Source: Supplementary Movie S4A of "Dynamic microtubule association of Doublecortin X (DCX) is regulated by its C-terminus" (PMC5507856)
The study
The authors use fluorescence recovery after photobleaching (FRAP) in living cultured cells to measure how DCX, a microtubule-associated protein, and tubulin itself exchange within the microtubule network. They test versions of DCX, microtubule drugs and hyperosmotic stress.

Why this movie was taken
It is the condition without sorbitol, for comparison with cells given hyperosmotic stress (0.5 M sorbitol, 1 h). COS-1 cells (monkey, fibroblast-like) express GFP-α-tubulin (green), which labels tubulin; the caption names no DCX construct or treatment. Single confocal view, 63x objective, 37 °C. In the protocol, ten images are taken before a small region is bleached (1 s, full laser power), then recovery is recorded every 3 s for 60 s. The file has 60 frames, so the real time per frame is uncertain. No clock, scale bar or box marking the bleached region is visible in the first and last frames.

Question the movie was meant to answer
Without sorbitol, does GFP-α-tubulin fluorescence return to the bleached region, and if so how fast and how completely?

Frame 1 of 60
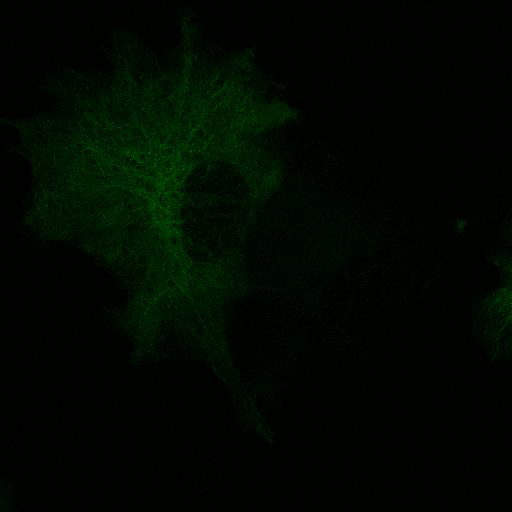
This COS-1 cell keeps its tubulin in two exchanging pools, and GFP-α-tubulin reports both: fine filaments are polymerised microtubules, and the diffuse haze between them is probably mostly free αβ-dimer, plus filaments too dense or out of focus to resolve. The filaments converge on a dense zone beside the nucleus, probably around the centrosome, and fan out into the broad, spread lamella and down a narrow tail. The nucleus excludes tubulin and appears dark, with a few microtubules crossing over or under it; small dark holes nearby are probably vesicles or other organelles. A neighbouring cell is much dimmer, presumably because it expresses less of the construct.

In other interphase cells, microtubules gain and lose dimers mainly at their ends, through growth and abrupt shrinkage, while dimers within the wall stay largely locked in. Bleaching a small region will therefore separate two processes: free dimers should diffuse back within seconds, whereas bleached polymer must be replaced by disassembly and regrowth, typically over tens of seconds to minutes. A 60 s recording may capture only part of that.

For now the network looks intact and extended, as expected without hyperosmotic stress. No sharply bounded dark patch interrupts it, so this is probably the pre-bleach state.

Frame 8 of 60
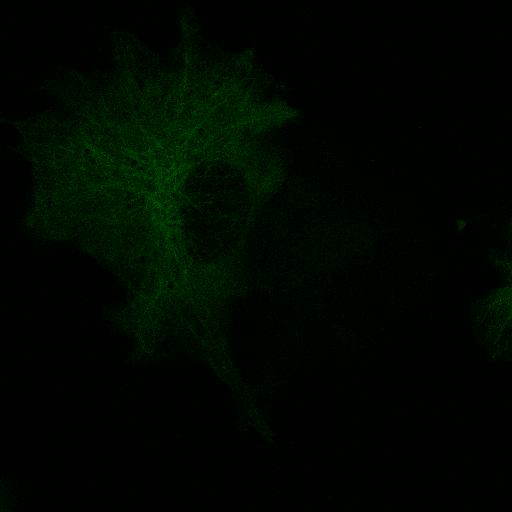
The cell holds its microtubule array in an apparent steady state: the dense zone beside the nucleus, the radiating filaments, the lamella edge and the tail all keep their layout. Single filaments over the nucleus and around the organelle-sized holes look different from frame to frame. Some of that may be real growth, shrinkage or sliding, but the tracks are too faint and crowded to follow individual ends, and a slight focus shift could do the same.

GFP-α-tubulin signal falls modestly across the whole cell, without the filaments dissolving into haze or pulling back from the periphery. Net depolymerisation is therefore unlikely; gradual bleaching by imaging or focal drift is more probable, and any later recovery must be judged against this decline.

No local patch has lost its signal, so these frames still look pre-bleach, consistent with the ten-image baseline, and they say nothing yet about tubulin exchange.

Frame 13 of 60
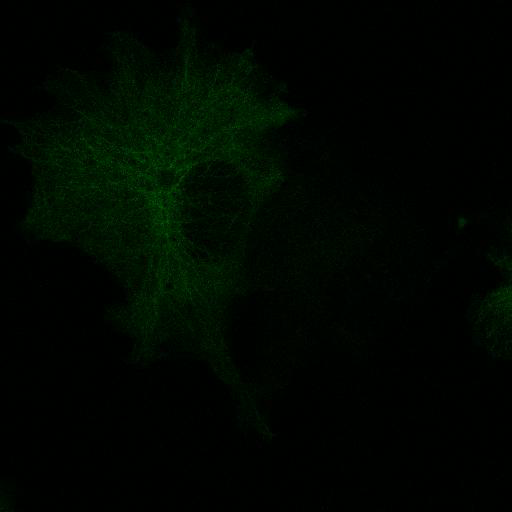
Tubulin in a small round area beside the nucleus, at the end of the convergence zone farthest from the tail, lost its GFP signal abruptly between frames 10 and 11. This is almost certainly the bleach: it follows ten baseline images, and filaments around it keep their layout, so the microtubules there are probably intact but carry dark GFP. The area is about a quarter as wide as the nucleus, and its centre drops to roughly 30% of its earlier level relative to the rest of the cell.

By frame 12 about a fifth of the lost signal is back, and frame 13 adds no more. A faint dim halo around the patch lifts over the same frames, so fluorescent free dimers probably moved in while bleached ones spread out, although brief reversible dimming of GFP could add to it. Free dimers should cross so small an area within about a second, so much of that exchange may already have been over by the first image.

The remaining deficit is then probably mostly polymer. If these filaments are anchored at the centrosome, replacing their dark dimers requires long shrinkage back past the patch, or new nucleation, so further recovery may be slow.

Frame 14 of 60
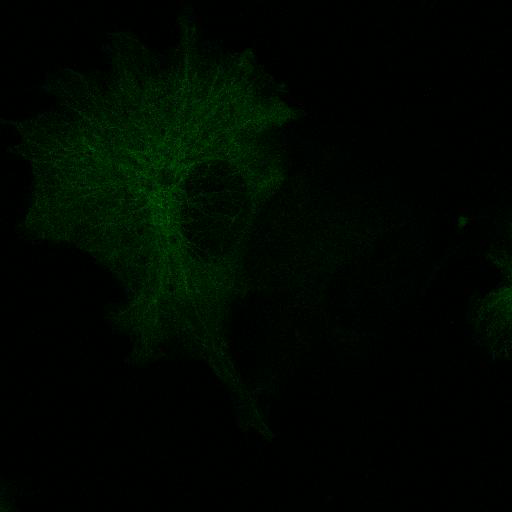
The bleached patch still lacks more than half of its GFP-α-tubulin, and this single step brings no clear recovery. The patch looks brighter at frame 14, but so does everything else: the lamella, convergence zone, tail and nuclear area all gain nearly a tenth together, and the neighbouring cells brighten too. Relative to the rest of the cell the patch rises by only a few percent of its original level, about the size of the ordinary frame-to-frame variation.

Microtubules could not assemble everywhere at once in one frame, and different cells would not do so together, so a change in illumination or focus is the likely cause. Biology also predicts little here. If one frame is about 3 s, a microtubule growing at the roughly 0.2 µm/s measured in another interphase cell line (PMC5962052) would extend about half a micrometre, so growth into the patch could refill little of it.

The radial array and cell outline are unchanged, which still fits bleached but intact microtubules.

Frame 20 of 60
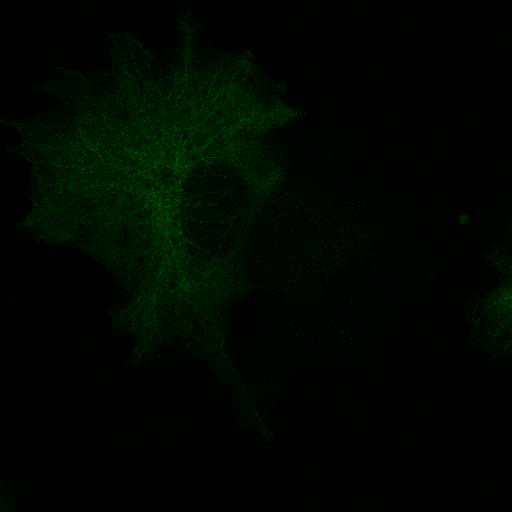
The bleached microtubules beside the nucleus are regaining fluorescent tubulin only slowly. From frame 14 to frame 20 the patch fluctuates between about 40% and 47% of its pre-bleach level relative to the rest of the cell, with a slight upward trend, so about a quarter of the lost signal has returned and most of that came back in the first step after the bleach. The patch is still distinct at frame 20.

A deficit lasting this long, roughly 27 s after the bleach at the protocol's spacing, is too slow for free dimer diffusion alone and supports dark tubulin still held in polymer. The slow part of the filling probably comes from new microtubules growing out of the convergence zone or through the patch, with some bleached ones shrinking away, though I cannot follow individual ends.

The whole cell is a few percent dimmer at frame 20 than at 19, which makes the patch look less contrasted without refilling it. The radial array persists, with no sign of general depolymerisation.

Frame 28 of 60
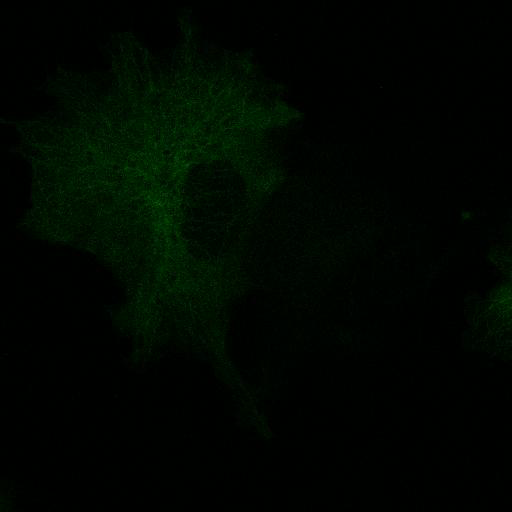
The bleached microtubules beside the nucleus continue to regain GFP-α-tubulin, gradually rather than in a step. Relative to the rest of the cell, the patch rises from about 46% of its pre-bleach level at frame 20 to about 56% at frame 28, so a little over a third of the lost signal is now back. This is the first clear slow gain. The patch is shallower but still recognisable between the convergence zone and the bright filaments along the nuclear edge.

Part of its lower visual contrast is not recovery, because the whole cell, convergence zone included, dims by several percent over these frames, probably through imaging bleaching.

The patch fills about evenly across its width rather than from the rim inward, which does not suggest a slow diffusion front. If the 3 s spacing holds, frame 28 is roughly 50 s after the bleach. Filling over tens of seconds fits polymer turnover, with bleached microtubules probably shrinking and new ones growing in from the convergence zone, though I cannot follow individual ends. The radial array persists, so this exchange appears to occur within a maintained overall network.

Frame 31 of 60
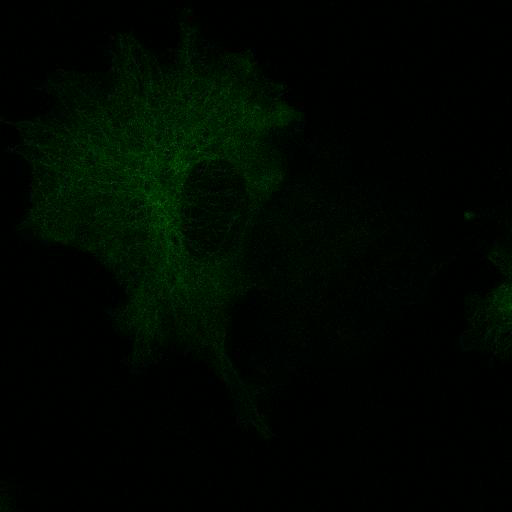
The microtubule network near the nucleus keeps its radial layout, and the bleached patch shows no clear further gain of GFP-α-tubulin in these few frames. It stays near 55–60% of its pre-bleach level relative to the rest of the cell. The cell as a whole brightens by several percent between frames 28 and 31, convergence zone, lamella and tail together, so the brighter filaments here report a shared change in illumination or focus rather than new polymer.

The patch remains as a shallow dip between the convergence zone and the bright filaments along the nuclear edge. Small dark holes, probably organelles that exclude tubulin, lie in and beside it and add to its unevenness, but they are too small to account for the whole deficit. Some bleached polymer has probably been replaced and some persists, which fits partial turnover.

At 3 s spacing this is about 60 s after the bleach, where the stated protocol would end. The file continues, so either the interval is shorter or the recording ran longer.

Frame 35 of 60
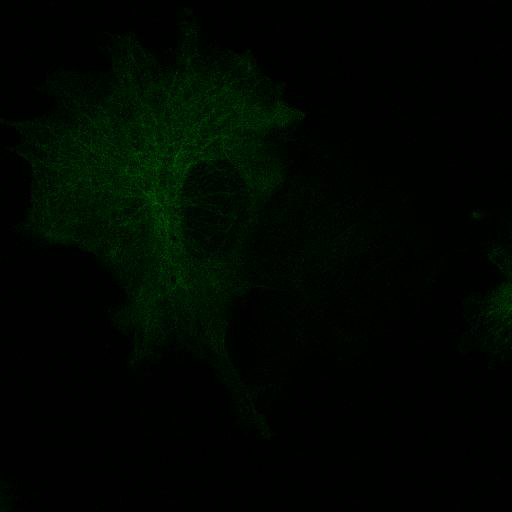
The microtubules beside the nucleus show no clear further recovery of GFP-α-tubulin, so refilling has slowed, or become too small to see against frame-to-frame variation. Relative to the rest of the cell, the patch ranges from about 55% to 63% of its pre-bleach level over frames 32 to 35, averaging just under 60%, so about two fifths of the lost signal has returned. The dip remains between the convergence zone and the nuclear edge.

Polymer exchange should not run back and forth from one frame to the next, so the small swings are better explained by imaging variation and by dark organelle-sized holes within the dip. Those holes also mean the remaining dip cannot be read entirely as unreplaced, bleached polymer.

Filaments still radiate from the convergence zone, cross the nucleus and curve around its edge. The array still reaches the lamella edge and tail, so slow tubulin exchange continues to look compatible with a maintained network.

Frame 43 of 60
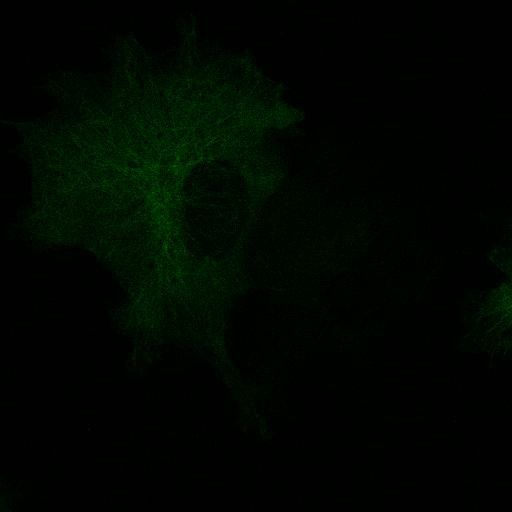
The microtubules in the bleached area still carry clearly less fluorescent tubulin than before the bleach, and recovery remains nearly flat. From frame 36 to frame 43 the area stays near 60% of its pre-bleach level relative to the rest of the cell, so somewhat more than half of the lost signal is still missing. This continues the slowing seen by frame 35: most of the visible gain came before about frame 30, and the polymer still dark is turning over slowly or not measurably.

Fine strands of signal and small organelle-sized holes lie side by side within the area, so it looks patchy and its border is hard to see in single frames. The whole cell is also dimmer than before the bleach, which makes the remaining dip easy to overlook.

Meanwhile the concave lamella margin on the side away from the nucleus begins to bulge outward, slowly and only locally. The cell therefore remodels its edge while the array still radiates to the lamella, the tail and across the nucleus, and tubulin exchange continues to fit turnover of individual microtubules within a maintained network.

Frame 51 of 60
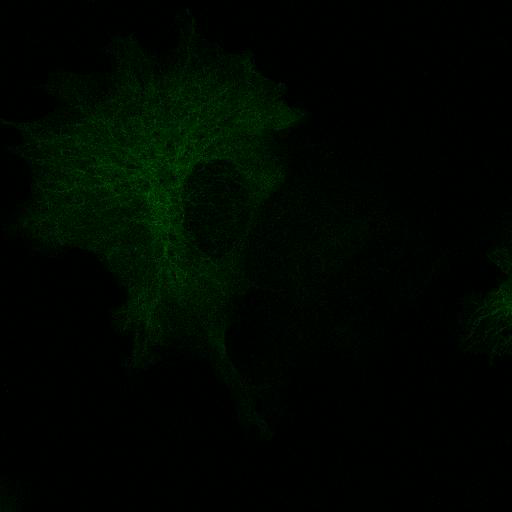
The microtubules in the bleached area show at most a very slow further gain of GFP-α-tubulin. The area averages about 62% of its pre-bleach level over frames 44 to 51, relative to the rest of the cell, so exchange there is near a plateau or in a slow phase, with about half of the lost signal still missing.

Several small dark holes, probably organelles excluding tubulin, lie in and around the area, and one at its nuclear side stays for many frames. They account for part of the local dimness, so the deficit is not all bleached polymer.

Across the rest of the cell the filaments have largely changed position since the start: their fine pattern now resembles that of the first frames only weakly, although small focus changes add to this. The radial plan, lamella and tail remain, and the lamella margin keeps bulging outward where it began to protrude. Microtubules therefore grow, shrink or slide within a maintained array, yet the polymer at its centre appears to be replaced only partly over the same time.

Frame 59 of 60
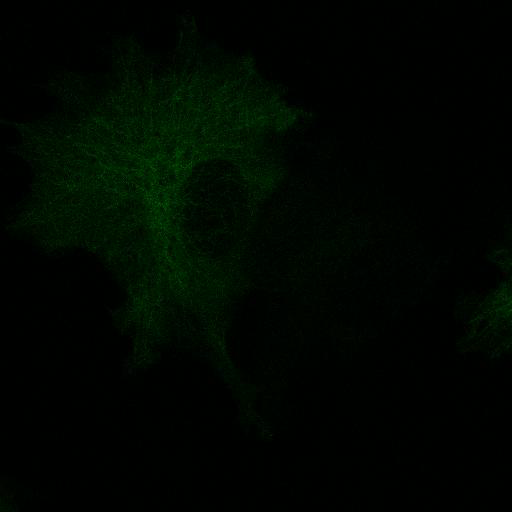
The microtubules in the bleached area remain only partly refilled. Over frames 52 to 59 the area averages about 65% of its pre-bleach level relative to the rest of the cell, slightly above the preceding frames, so about half of the lost signal has returned. Any further exchange is slow. Small organelle-sized holes still lie in the area and blur the outline of the dip, so part of the remaining deficit may be tubulin-free organelle space.

The whole cell is nearly a tenth dimmer than just before the bleach, the convergence zone slightly more so. The array still reaches the lamella edge and tail, so imaging bleaching explains this better than net depolymerisation, and the fading of the surroundings is what lets the area look nearly uniform.

Overall, without sorbitol, tubulin signal returned with a small fast part and a slower part, and by the end only about halfway. That fits rapid exchange of free dimers followed by partial polymer turnover within a maintained network. In other interphase cells fluorescent tubulin on microtubules recovers with an average half-time near 200 s (cited in PMC3610906), so incomplete recovery here is expected. The uncertain frame interval leaves the absolute speed open.

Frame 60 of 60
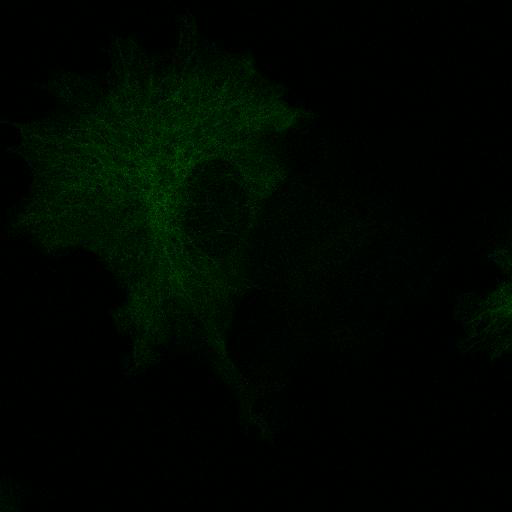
The microtubule network makes no resolvable change in this last step. One frame allows too little growth or shrinkage for polymer exchange to show, so it neither adds to the recovery nor reverses it.

In the bleached area beside the nucleus, a faint dim gap still lies between two brighter strands rising from the convergence zone. Small organelle-sized holes have lain in this area for many frames and probably form part of the gap. The rest is probably bleached polymer that has not been replaced, because the area still holds only about two thirds of its pre-bleach tubulin signal after allowing for the fading of the whole cell.

The array still radiates to the lamella edge and into the tail, so the cell ends with its network in place. The movie therefore supports a slow and partial return of GFP-α-tubulin without sorbitol, roughly half of what was bleached, and not a complete one.

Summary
This COS-1 cell exchanges tubulin between free dimers and a microtubule array that converges beside the nucleus, probably at the centrosome. Dimers should diffuse across a small area within about a second, whereas polymer is renewed by shrinkage and regrowth; in other interphase cells fluorescent tubulin on microtubules recovers with an average half-time near 200 s (cited in PMC3610906). Before the bleach (frames 1–10) the array looked steady. Between frames 10 and 11 a round patch at the end of the convergence zone farthest from the tail fell to about 30% of its earlier signal, relative to the rest of the cell, while filaments around it stayed in place. It rose to about 40% at frames 12–13, 45% over frames 14–20, 54% over 21–28, 59% over 29–35, 60% over 36–43, 62% over 44–51 and 65% over 52–60. If frames are 3 s apart, frames 20, 31, 43 and 60 fall about 27, 60, 96 and 147 s after the bleach. The radial plan stayed extended throughout, so polymer probably turned over within a maintained array, though no individual end could be followed. Whole-cell dimming of nearly a tenth after the bleach is probably mostly imaging bleaching; shared jumps in brightness, as at frame 14, are not recovery.

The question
Yes, GFP-α-tubulin returns without sorbitol, but only partly. About a fifth of the lost signal is back by the second image after the bleach, probably free dimers. A slower gain follows, mostly before about frame 30, with a half-time of very roughly 10–14 frames (30–40 s at 3 s spacing). By the end about half of the lost signal has returned, and the curve is nearly flat or creeping upward. Organelle-sized holes within the patch probably account for part of the remaining deficit, so replacement of bleached polymer may be somewhat higher than this. Absolute speed is unresolved because the frame interval is uncertain. In the paired movie with sorbitol, one cell was bleached more deeply, showed only a small early rise and regained about a quarter of its lost signal in the same number of frames. That fits slower exchange under hyperosmotic stress, but one cell each, different bleach depths and unknown intervals do not establish it.

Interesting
1. The cell reshapes its edge while its microtubules turn over. The concave lamella margin on the side away from the nucleus bulges outward, mainly from about frame 34 to 50, by roughly a seventh of the nuclear width, and the bright neighbour at the edge of the field also spreads. The cell's total area hardly changes, so gains are balanced by losses elsewhere. Confidence is moderate, since focus affects thin edges. A membrane marker with a plus-end marker such as EB3 would test whether microtubules grow into the protrusion.

2. Filaments across the whole cell change position within tens of frames while the radial plan persists, yet the bleached centre refills only about halfway. Peripheral ends may move and exchange faster than the polymer near the convergence zone. Confidence is low, because focus shifts also change the filament pattern. EB3 tracking combined with bleaching at matched central and peripheral sites would test it.

3. The bleach lies beside the probable microtubule-organising centre, so new nucleation there may dominate the slow refilling, and recovery may differ from that in the lamella. This is a hypothesis from position alone. A centrosome marker, and recovery measured with nucleation inhibited, would test it.

